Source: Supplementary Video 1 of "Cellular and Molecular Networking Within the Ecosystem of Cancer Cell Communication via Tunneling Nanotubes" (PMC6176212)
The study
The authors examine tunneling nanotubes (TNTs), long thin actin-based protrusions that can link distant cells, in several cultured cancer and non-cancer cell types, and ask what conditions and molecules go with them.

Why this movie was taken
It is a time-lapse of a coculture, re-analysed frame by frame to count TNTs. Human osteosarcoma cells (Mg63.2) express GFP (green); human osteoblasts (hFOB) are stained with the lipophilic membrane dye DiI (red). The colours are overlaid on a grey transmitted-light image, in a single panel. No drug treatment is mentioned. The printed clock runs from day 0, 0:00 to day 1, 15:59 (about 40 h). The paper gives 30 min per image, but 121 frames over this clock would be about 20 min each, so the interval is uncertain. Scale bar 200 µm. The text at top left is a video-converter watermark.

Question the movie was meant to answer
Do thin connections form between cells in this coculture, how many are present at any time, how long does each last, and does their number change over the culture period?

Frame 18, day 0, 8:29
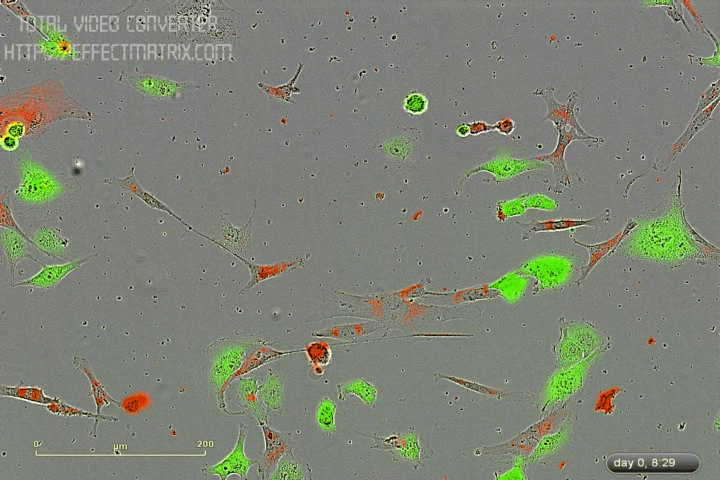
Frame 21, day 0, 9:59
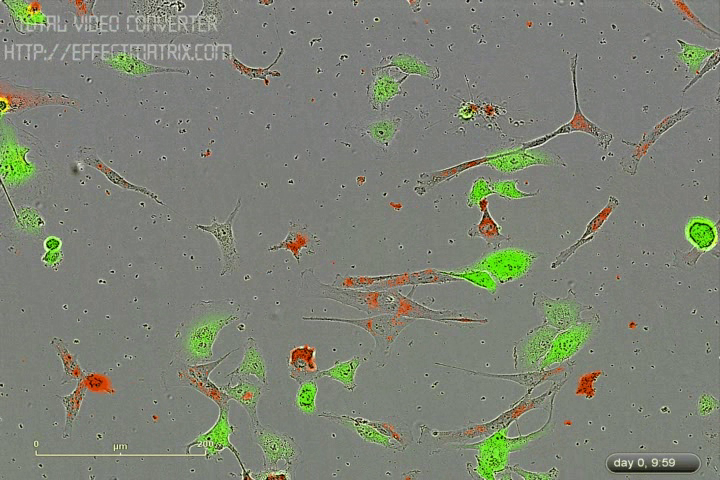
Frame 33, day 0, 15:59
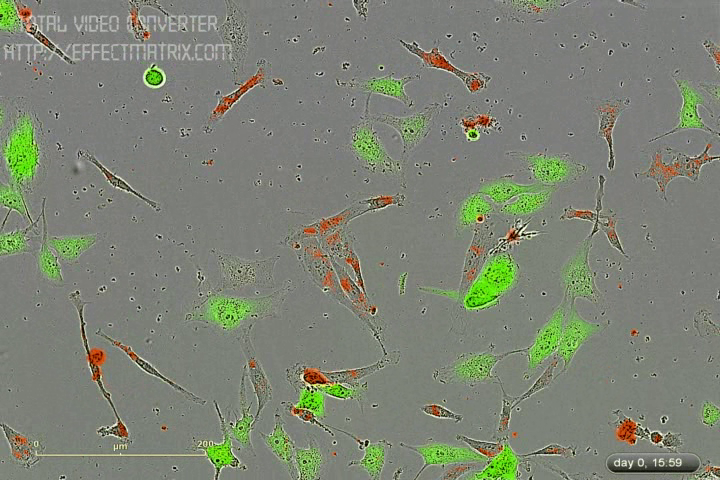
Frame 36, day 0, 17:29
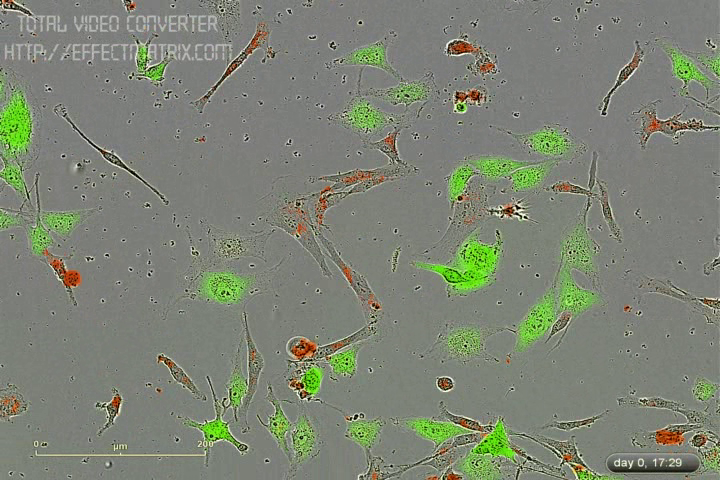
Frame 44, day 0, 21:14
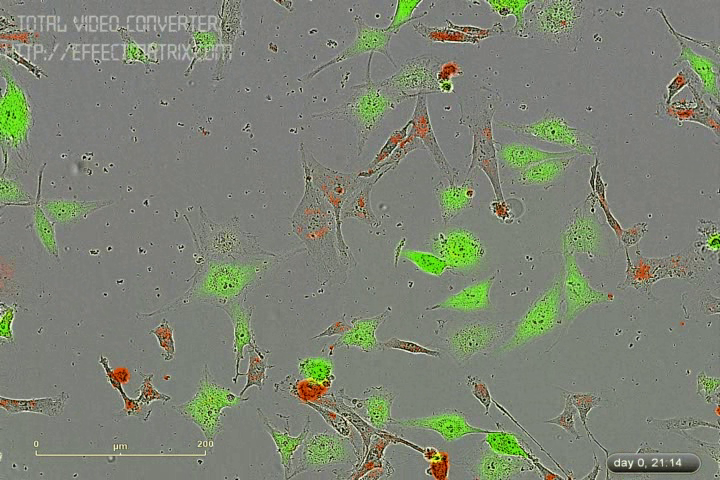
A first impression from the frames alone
Living osteoblasts attach to inert DiI-rich bodies and appear to haul them over long distances. Seen: three separate bodies move only once an osteoblast is attached. The star-shaped body stays nearly still from frame 1 to 28, has an osteoblast tail at frame 31 and is displaced by frame 33. The left clump is still until an osteoblast joins it around frames 18-21, then changes position with that cell through frame 49. A DiI-rich shrivelled body, probably the osteoblast that died beside the bright tumour pair, lies at the end of an osteoblast process at frames 44-49 and is roughly 100 µm higher by frames 59-66. Known: non-professional cells can bind and clear corpses. Inference: osteoblasts bind corpses or debris and tow or begin to engulf them. The notes treat two other clumps as pulled one at a time. Here it looks like a repeated behaviour that moves dye around without nanotubes.

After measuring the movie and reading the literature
Osteoblasts carry lifeless bodies across a dish
In one movie, two of three followed dye-filled, apparently dead bodies lay still for hours until a living bone-forming cell touched them and then moved with that cell; the third was also hauled by such a cell but had moved once before.

Limits first. There is no death stain, no bead control, no myosin block and no second movie, and I did not survey every contact against every motion. The strict claim, that bodies move only once an osteoblast is attached, fails for one of three bodies: the corpse moved about 60 µm at frames 31-33 beside moving tumour cells.

What remains is still clear. Dead cells collect in a culture, and without macrophages ordinary tissue cells meet them. Here living osteoblasts stick to dye-rich, apparently lifeless bodies and take them along, in three of three bodies followed.

The field jumps by tens of pixels, so drift was corrected by matching debris points; no closure error exceeded 3 px. The cleanest case is the star-shaped body: within 0-2 µm per axis for about 13 hours. At frame 28 an osteoblast is close; at 29 it overlaps the body, which starts to move. The body rides on the osteoblast's front until, at frame 32, the cell rounds up, tied to it by a thin process. One frame later the process is gone and the body is beside the cell, about 70 µm away.

The left body is still until a fine process touches it at about frames 17-18; it moves at 21. It then travels more than 100 µm out and back with one osteoblast, so this is carriage, not directed hauling. The third body is an osteoblast seen to die. From frame 42 it sits at the tail of a stretching osteoblast; at 52-58 it moves about 104 µm, half of it in one 15-minute step as the tail vanishes.

Other measurements are less tidy. One red fleck stayed still (0.6 µm rms), but two other red objects moved and were not classified; a fleck by the left body stepped about 9 µm with an osteoblast near. A corpse cluster jumped about 26 µm next to a tumour cell, and tumour cells hold red remnants, so binding is not special to osteoblasts. Engulfment is not seen to finish, and dye handover is not shown.

The best reading is adhesion followed by passive carriage. Contraction and corpse recognition are inference; simple stickiness is about as likely. The paper uses this movie only to count nanotubes. The nearest paper opened shows zebrafish epithelial arms pushing apoptotic cells; engulfment by tissue cells is known. What is left as new is osteoblast carriage, from three bodies in one field.

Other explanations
1. Drift or stage jumps: about 2%; corrected star and left tracks are flat before contact.
2. Bodies are living rounded cells moving alone: about 10% for the left body (round, smooth); less for the star (fixed ragged outline for 13 h) and the corpse (shrivelled, bubbled).
3. Non-specific sticking to loose debris, no corpse recognition: about 45%. Favoured by tumour cells also holding remnants. Cannot be separated from corpse binding here.
4. Early engulfment: about 20% that any body is partly internalised; bodies persist for hours and no uptake is seen to finish.
5. Frame 59-66 body is another cell: rejected by seeded frame-by-frame tracking through 52-58 and crops.
6. Tumour cells or other neighbours move bodies: likely for the corpse at 31-33 and the top cluster at 41-42; not seen for the three osteoblast-borne intervals.
7. Chance coincidence of contact and motion: not formally tested; unlikely for the star after 13 h of stillness.

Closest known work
Nearest opened: PMC13522565 (passages): zebrafish epithelial 'epithelial arms' push apoptotic targets and disperse them without target motility, citing that group's earlier work. Same: non-professional phagocytes displace passive dead cells. Left as new: carriage and hauling by cultured human osteoblasts, seen for 3 bodies, with process withdrawal in 2.
PMC6695441 (opened in part): 21 normal tissue cell lines engulf necrotic cells. Differs: counts completed engulfment; no towing or osteoblasts in what was read.
PMC10349065 (opened, passages): bone-marrow stromal cells perform efferocytosis. Differs: uptake and differentiation, not transport.
PMC11390485 (opened, passages): hair follicle stem cells clear dying neighbours; described as non-motile.
PMC10820749 (abstract only): Müller glia hand dying cells to microglia. PMC6796833 (title only): non-professional engulfment of necroptotic and pyroptotic cells.

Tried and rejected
Tile-based drift correction replaced by debris matching. First automatic 'corpse' track followed the top two-corpse cluster and a second lost its target; seeded tracking was used. Star tracking failed automatically after frame 32, so its position came from the blob list. 'Only once attached' rejected for 1 of 3. Directed one-way hauling rejected for the left body, which came back. Dye handover: ring count inconclusive. A red-object control panel gave one clean static fleck and two unclassified movers, so it supports tracking precision, not the rule that untouched bodies never move. Ten literature searches, eight of them on phagocytosis or transport, showed no osteoblast or fibroblast towing case; they see titles and abstracts only.

